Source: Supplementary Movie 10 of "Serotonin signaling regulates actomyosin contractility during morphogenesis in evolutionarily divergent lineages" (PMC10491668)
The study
The authors use live imaging and genetics in Drosophila embryos to test what serotonin receptors and other G protein-coupled receptors do in the ectoderm during germ-band (axis) extension.

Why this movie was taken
It combines loss of one receptor, the adhesion GPCR Cirl, with overexpression of another, the serotonin receptor 5HT2A. Three rows: control (top), Cirl-/- null mutant (middle), Cirl-/- with 5HT2A overexpressed, labelled 5HT2A++ (bottom). Left column: Lifeact::mCherry, reporting F-actin. Right column: sqh::eGFP, the tagged regulatory light chain of Myosin II (the supplement's caption says sqh::mCherry, but the frame labels and Methods say GFP). Both are shown in grey. 100X spinning disk; each frame is a maximum projection of the 10 most apical planes, 0.5 µm apart, every 15 s. Printed clock runs from -05:00 to 20:00 (min:sec); what time zero marks is not stated for this movie. In the paper, vertical junctions are dorsal-ventral oriented and horizontal ones anterior-posterior. Scale bar 10 µm.

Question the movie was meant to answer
How do F-actin and Myosin II levels and distribution, at cell junctions and across the apical cell surface, compare among the three genotypes over time?

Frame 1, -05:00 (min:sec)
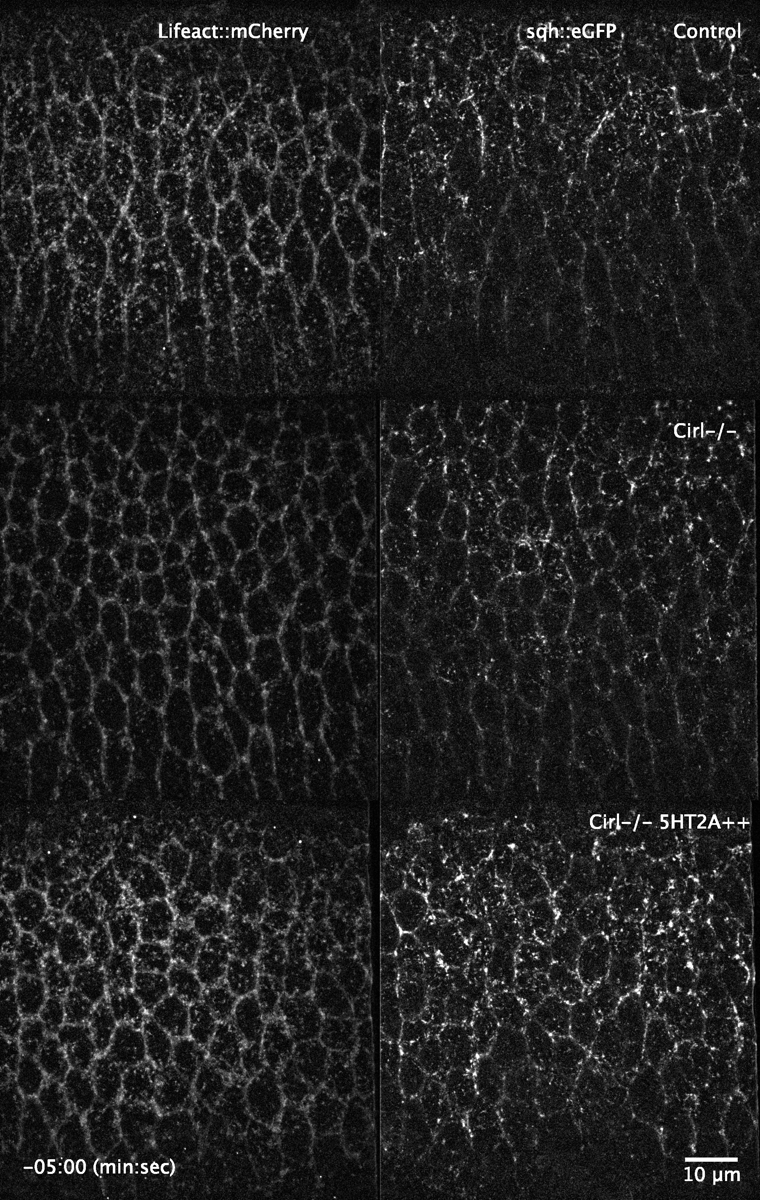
The ectoderm is an epithelial sheet that elongates along the anterior-posterior axis mainly through cell intercalation. Myosin II pulls on actin in two apical pools: a junctional pool enriched on vertical junctions, which shrinks them so that neighbours exchange, and a medial pool that pulses across the apical surface. From other work, GPCRs drive both through heterotrimeric G proteins, Rho1 and Rok, with Gα12/13-RhoGEF2 acting medially and Gβγ-Dp114RhoGEF at junctions. Cirl is linked to Toll-8, which helps polarise Myosin II. The experiment asks whether excess 5HT2A can still raise Myosin II without Cirl.

At this moment all three sheets are intact, and Myosin II is already active. Control cells, many elongated dorsal-ventrally, carry it on some vertical junctions and in medial puncta, mostly in one half of the field; elsewhere only faint vertical lines show. Cirl-/- cells have scattered puncta and generally weak, broken junctional signal, with dimmer F-actin. Cirl-/- 5HT2A++ cells have the most Myosin II, in dense medial clusters and along junctions of several orientations, suggesting that 5HT2A can boost activity without Cirl. This is one embryo per genotype, and differences in developmental stage or in the region imaged could contribute, so the time course matters.

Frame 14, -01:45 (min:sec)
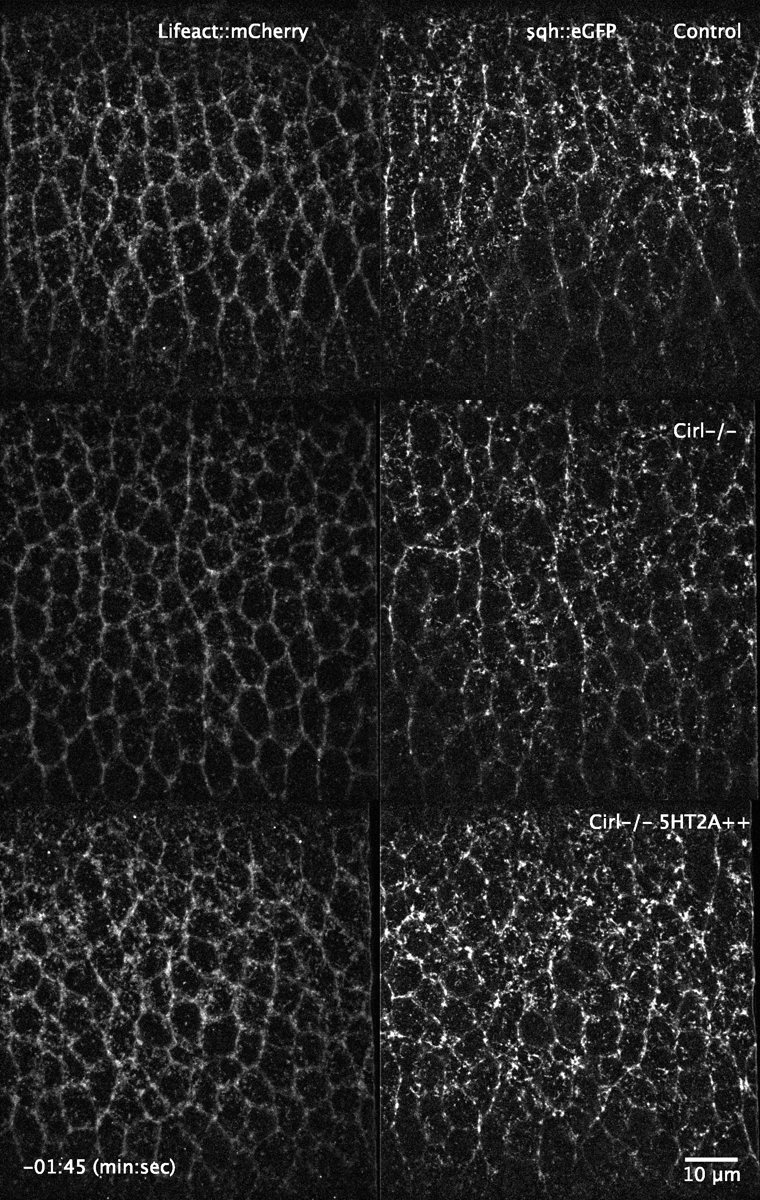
All three sheets are now being drawn bodily along the dorsal-ventral axis while they recruit more Myosin II. Cells move toward the initially quiet half at about 3 µm/min in control and 4 µm/min in the other two. In other embryos invaginating mesoderm pulls germ-band ectoderm ventrally and stretches it dorsal-ventrally (PMC11081494), so that half is probably the ventral side. Axis extension has barely begun: control lengthens about 7% along the anterior-posterior axis, the other two 3-4%. Control Myosin II strengthens on vertical junctions and in medial clusters, and reaches the quiet half largely because active cells are carried there; cells that started deeper in it gain little.

Cirl-/- cells, weak at first, now carry beaded Myosin II lines along vertical junctions, some running past several cells with matching F-actin. Cirl is therefore not essential for Myosin II polarity, and part of the early deficit may have been timing.

Cirl-/- 5HT2A++ cells stay highest and gain further, with dense medial clusters and bright junctions of many orientations. F-actin hardly changes, suggesting motor recruitment rather than wholesale actin assembly.

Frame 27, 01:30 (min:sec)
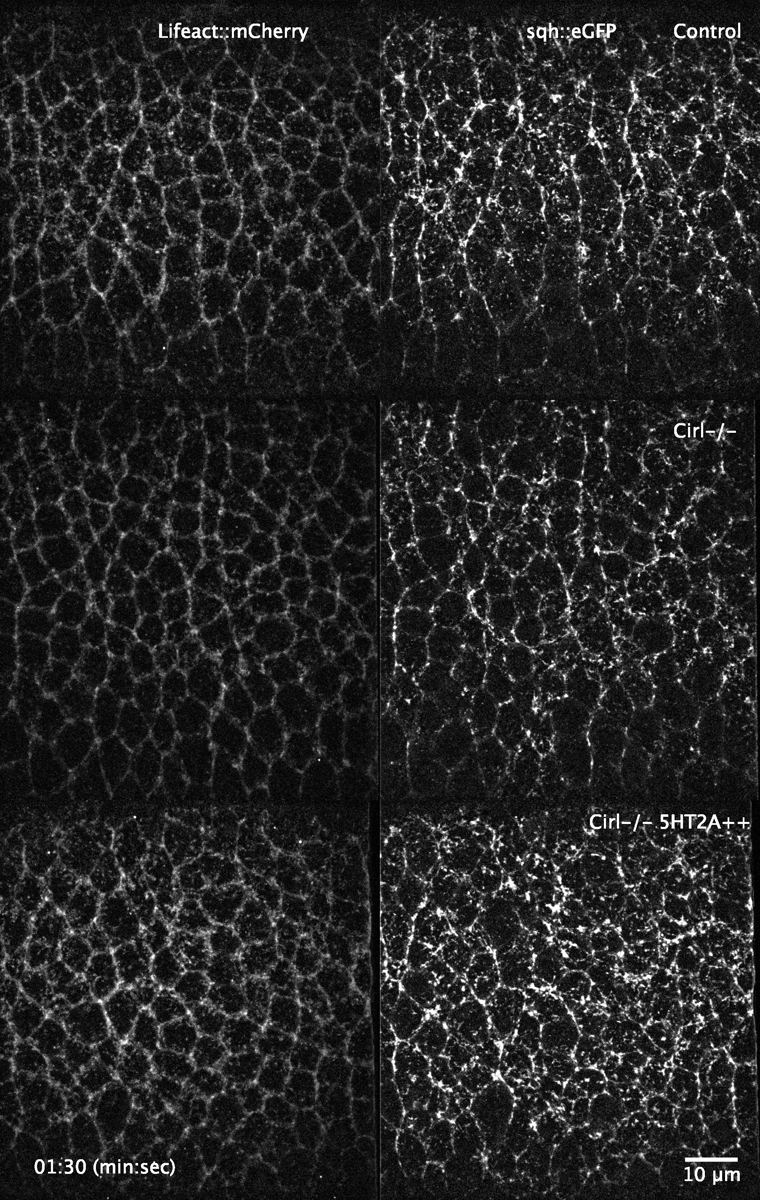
The tissue has started to converge and extend while control cells build the planar-polarised junctional pool. Over these 3 min control lengthens about 15% along the anterior-posterior axis, the other two 6-9%. Control medial clusters are dense up to about 00:00, then Myosin II becomes brighter and more continuous on vertical junctions, while horizontal junctions stay weaker. In other work medial pulses flow into shrinking junctions, though direct junctional recruitment would look similar. Active cells keep being carried into the quiet half, where only the margin remains faint.

Cirl-/- cells gain Myosin II more modestly: vertical cables form and partly break up, and medial puncta remain sparse. Delay alone explains the deficit less well; the mutant probably keeps polarity but recruits less motor. That polarity still works: a Myosin II-lined vertical contact between two Cirl-/- cells shrinks until about -00:45, when four cells meet at one point, though the new contact stays too short to call a finished exchange.

Cirl-/- 5HT2A++ cells activate nearly the whole field, with Myosin II on junctions of all orientations and changing medial clusters. Excess receptor therefore seems to raise amplitude without restricting it to vertical junctions. F-actin changes little in any genotype.

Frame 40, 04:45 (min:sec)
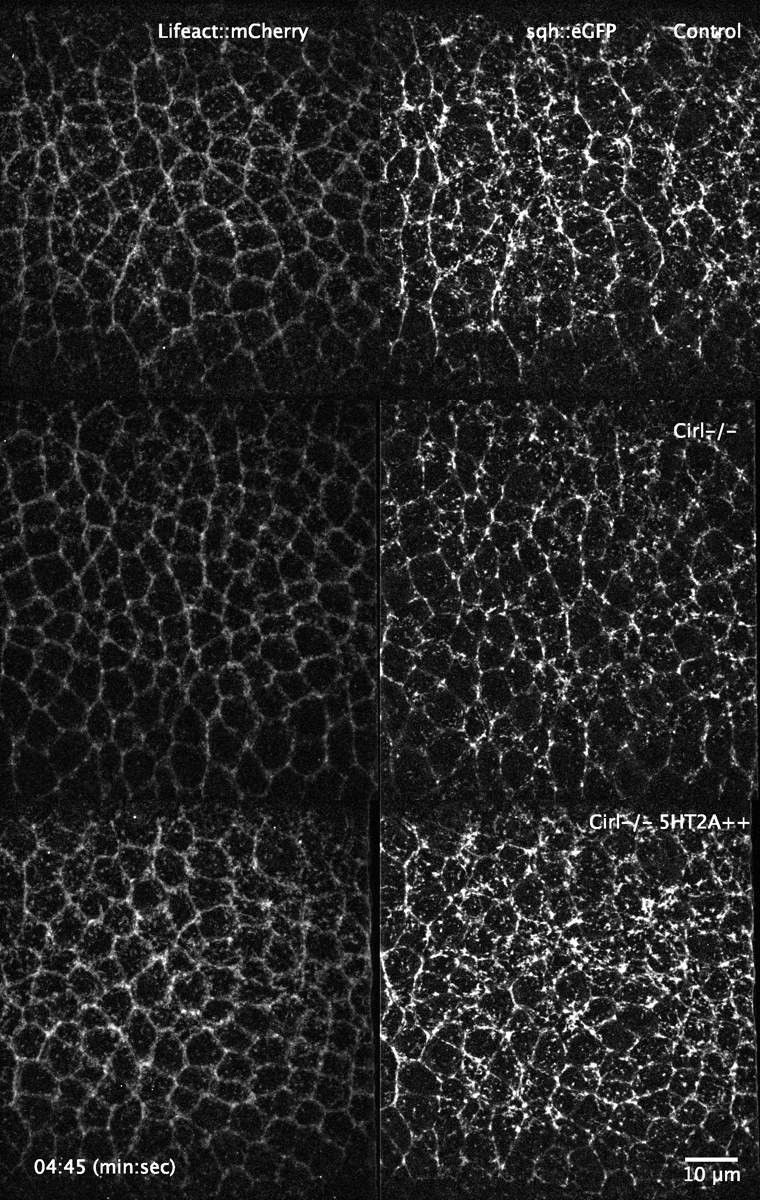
Control cells have entered the phase when the junctional pool should be driving intercalation. Medial Myosin II surges around 03:00, then vertical junctions brighten into thick, nearly continuous cables by 04:15, repeating the medial-then-junctional order without showing flow between the pools. The sheet extends about another 12%, against 8-9% in the other two. Control apices, about 1.4 times longer dorsal-ventrally than anterior-posteriorly at the start, are now close to 1.1. Several junctions converge toward shared points, consistent with shrinking vertical contacts, but I cannot follow a complete neighbour exchange.

Cirl-/- cells keep a weak, beaded pattern: vertical cables come and go, and Myosin II stays well below control. A persistent gap favours reduced recruitment over delay.

Cirl-/- 5HT2A++ cells fluctuate on a level that is still rising. Medial clusters keep remodelling, and Myosin II rings many cells on all sides. Vertical junctions carry only about 1.1 times the signal of horizontal ones, against about 1.4 in control, mainly because horizontal junctions are loaded. Yet a thick vertical cable is present at one end of the field by 04:45, so polarity cues still act there. High but less directional tension could make junction shrinkage less efficient.

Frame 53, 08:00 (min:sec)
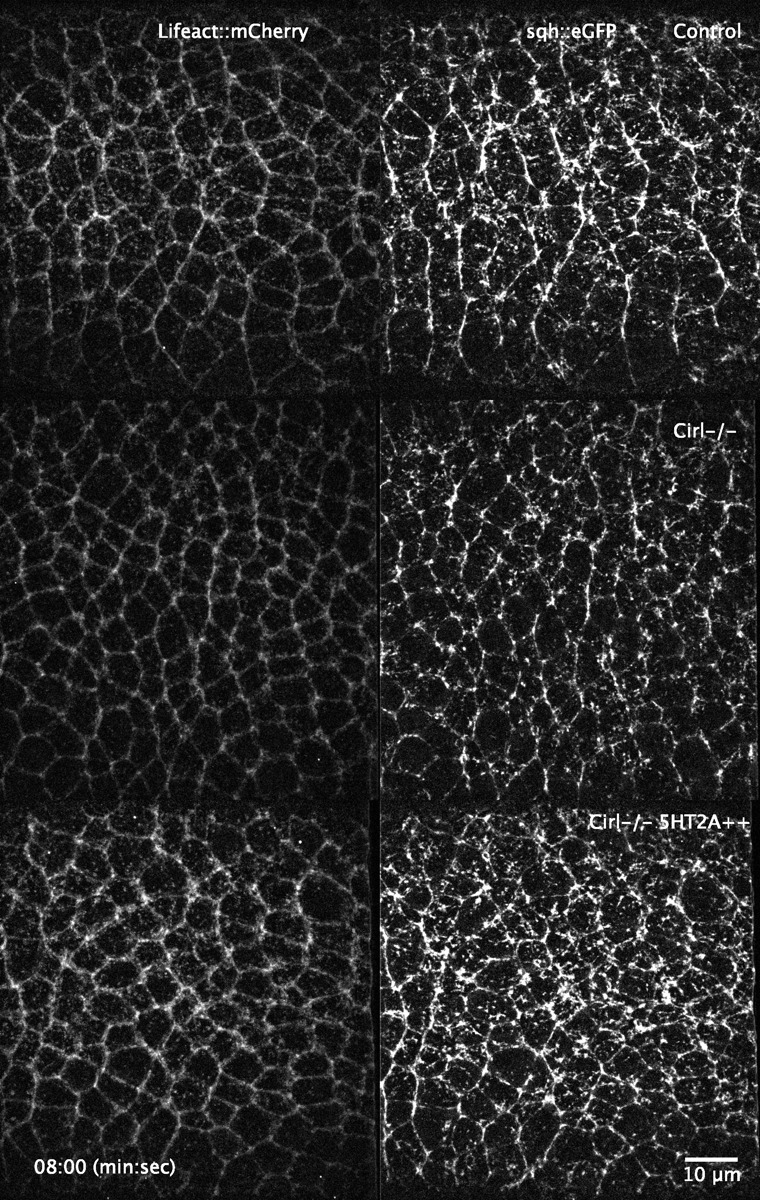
Control cells keep the junctional machinery engaged while medial activity continues to pulse, and this is their fastest extension so far, about 15% in just over 3 min. Medial Myosin II is dense around 05:15, and by 07:00 several cables converge on a bright focus, with F-actin outlines meeting there. This resembles a rosette-like vertex, although a local medial pulse could contribute and I do not see it resolve. The focus disperses, while long vertical cables persist at 08:00. Cells carried to the quieter margin lose F-actin as well as Myosin II signal, so the sheet curving out of the imaged planes probably adds to its dimness.

Cirl-/- cells now carry thin, somewhat more continuous Myosin II around many cells, with a few vertical cables but still little medial signal. The junctional pool is thus maturing slowly, still below control.

Cirl-/- 5HT2A++ cells gain Myosin II only slowly as medial clusters reshuffle. The vertical cable at one end is joined by a second as tissue moves into the field, and both stand out by 08:00. Vertical bias therefore survives at least regionally; abundant medial and horizontal Myosin II probably masks it elsewhere.

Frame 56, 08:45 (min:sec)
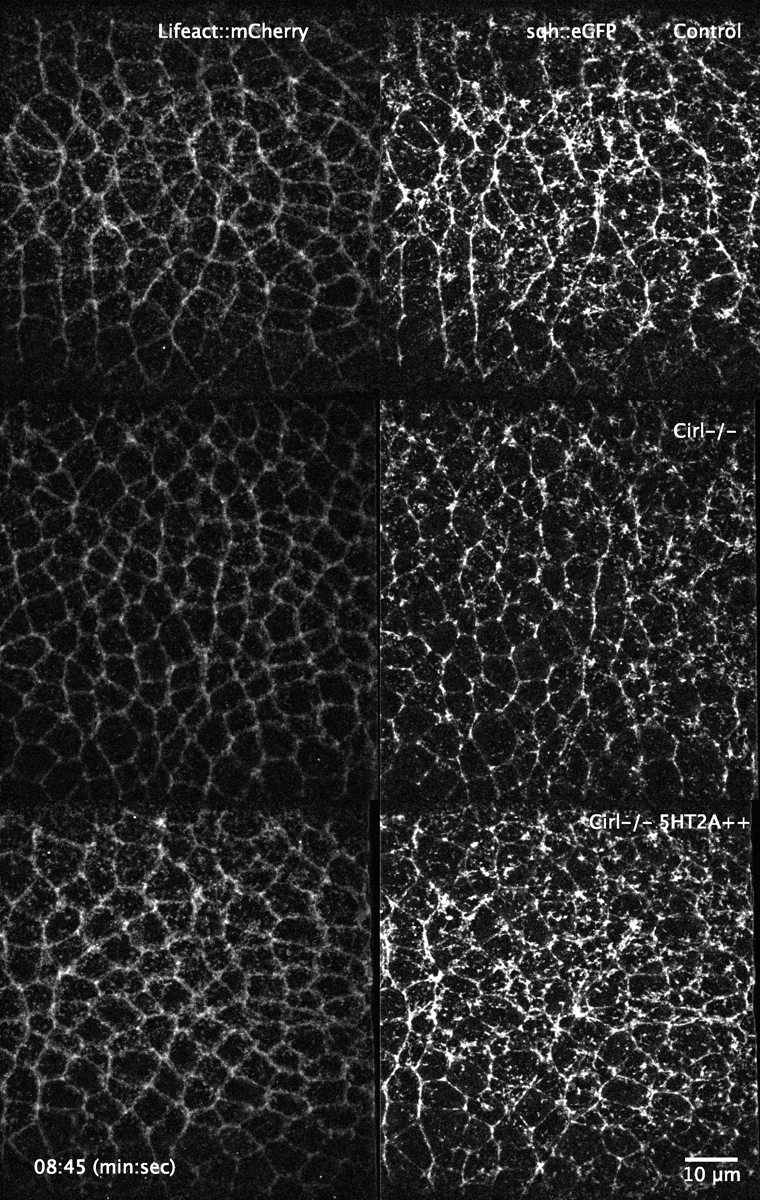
The two apical Myosin II pools are turning over at different speeds. In control cells medial puncta rearrange between successive 15 s time points and become denser by 08:30-08:45, reaching toward the quieter margin. Many vertical cables persist throughout, although some segments brighten, thin or bend. Junctional motor is therefore probably held more stably, perhaps by sustained local Rho1-Rok activity and tension, while medial clusters assemble and disperse in pulses. Medial activity rises here without a general loss of cables, so the earlier medial-then-junctional sequence looks more like overlapping activity than a strict handover.

Cirl-/- cells keep one long vertical cable with matching F-actin through the interval, but most junctions stay beaded and medial puncta sparser than in control. Cables can thus be maintained without Cirl, even though overall recruitment is low.

Cirl-/- 5HT2A++ cells show no clear net change: vertical cables persist at one end, while elsewhere clusters reshuffle and Myosin II also lines horizontal junctions, so excess receptor still sustains both pools.

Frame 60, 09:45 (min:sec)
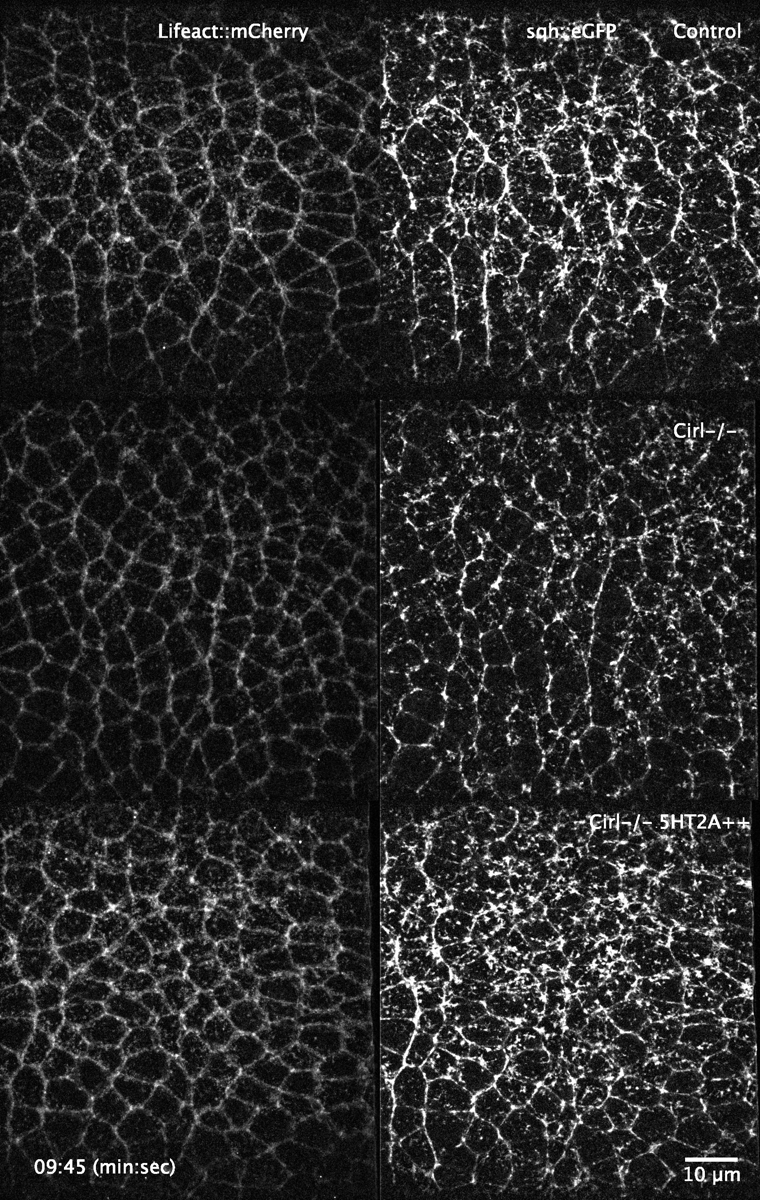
Control cells keep medial Myosin II pulsing while vertical junctions hold their load. Medial puncta, dense at 08:45-09:00, thin out in several cells toward the quieter margin by 09:45, while neighbouring vertical cables remain thick. From about 09:15 the motor condenses into a bright focus on one junction near that margin. F-actin outlines meet there, so it may be a contracting vertex, but one minute cannot show whether neighbours exchange or a medial pulse simply reached the junction.

Cirl-/- cells retain their long vertical cable, now thinner in places, while other junctions stay beaded. Medial puncta become more numerous in one half of the field, still sparser than control, so the medial pool is weakened rather than lost.

Cirl-/- 5HT2A++ cells intensify medial clusters and horizontally aligned streaks from about 09:15 while the cables at one end persist. Their overall Myosin II signal rises about 6% within this minute, so the tissue is still stepping up contractility, mostly off the vertical junctions, probably from strong Rho1-Rok activation superimposed on surviving polarity cues. F-actin levels change little in all three genotypes.

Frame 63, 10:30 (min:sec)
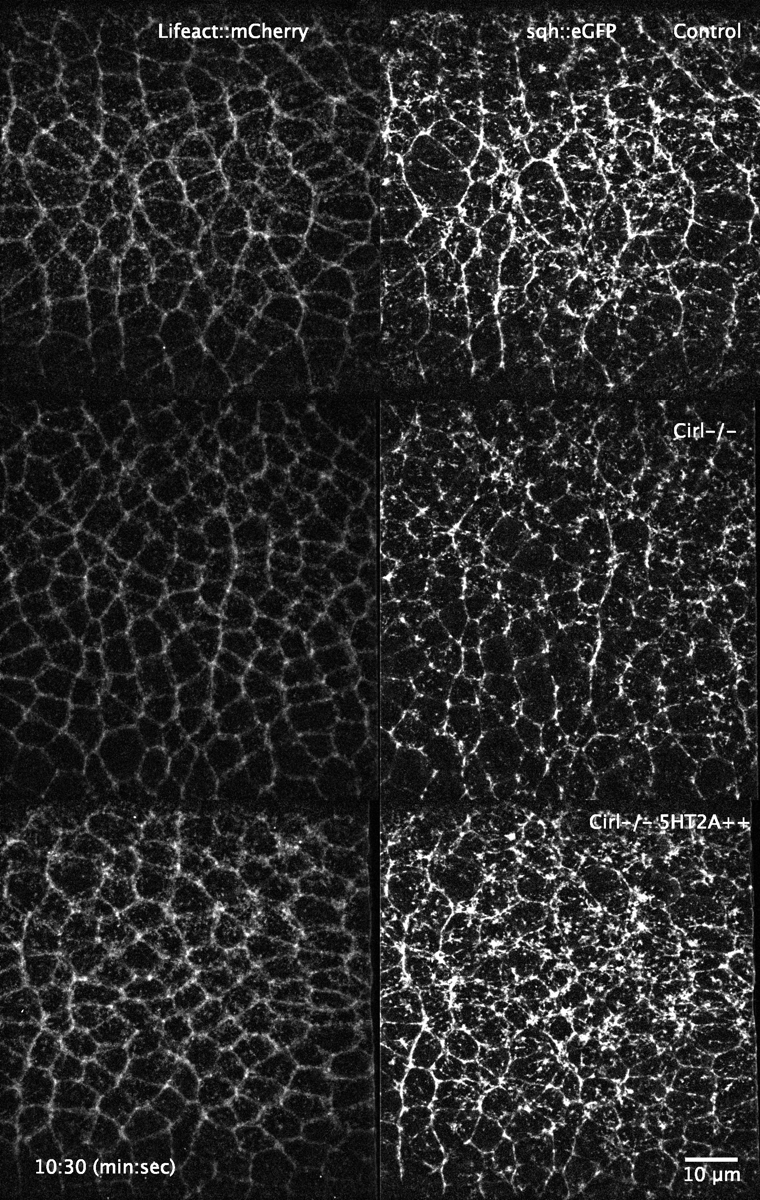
Control cells are relocating contractile activity rather than raising it. The Myosin II focus near the quieter margin, which I suggested might be a contracting vertex, stays bright to 10:00 but fades by 10:30. Its vertical junction remains, so a transient pulse reaching the junction now seems likelier. Deeper in the active region, two cables flanking a small cell draw closer and a new focus forms on one of them by 10:15-10:30. That cell's apex appears to narrow, probably under combined medial and junctional pull, though no neighbour exchange is resolved. Other vertical cables persist but bend as neighbouring cells change shape.

Cirl-/- cells keep their long cable, with matching F-actin, but its Myosin II redistributes: by 10:30 the stretch nearer the initially quiet side is thick while the rest is thin yet continuous. Motor turnover therefore continues within a maintained cable. Medial puncta remain sparser than in control.

Cirl-/- 5HT2A++ cells hold the level they have just gained: medial clusters reshuffle, and the regional vertical cables persist.

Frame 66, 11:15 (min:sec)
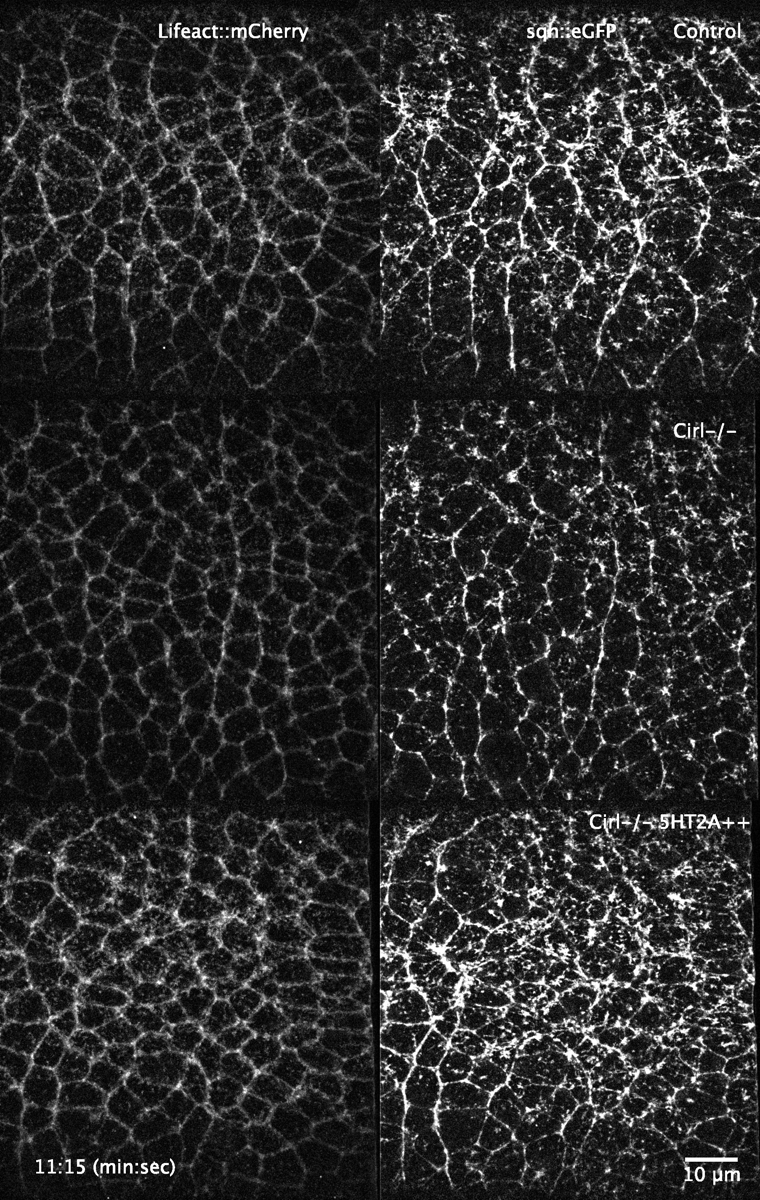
Control cells appear to be consolidating a local burst of Myosin II into junctional cables. At 10:30-10:45 dense puncta crowd the apices beside one long vertical junction near the quieter margin. By 11:00-11:15 they are sparser there, and the junction carries a thick, nearly continuous, straighter line with matching F-actin. This fits medial motor flowing into the junction, though local loss with independent junctional recruitment would look the same. The focus on the cable flanking the small cell disperses without that cell disappearing, so its apparent narrowing was probably pulsatile rather than the start of a completed exchange.

Cirl-/- cells extend thin Myosin II along their long cable and link more beaded vertical junctions, mainly in the half away from their denser puncta. Alignment therefore still matures at low motor levels.

Cirl-/- 5HT2A++ cells condense Myosin II into a bright focus on one of the regional vertical cables by 11:15, while medial clusters stay dense nearby. F-actin looks denser across some of these apices, and both signals edge up across the sheet, by about 3% for Myosin II and 5% for F-actin. Stronger contraction here may therefore involve some actin accumulation as well as motor.

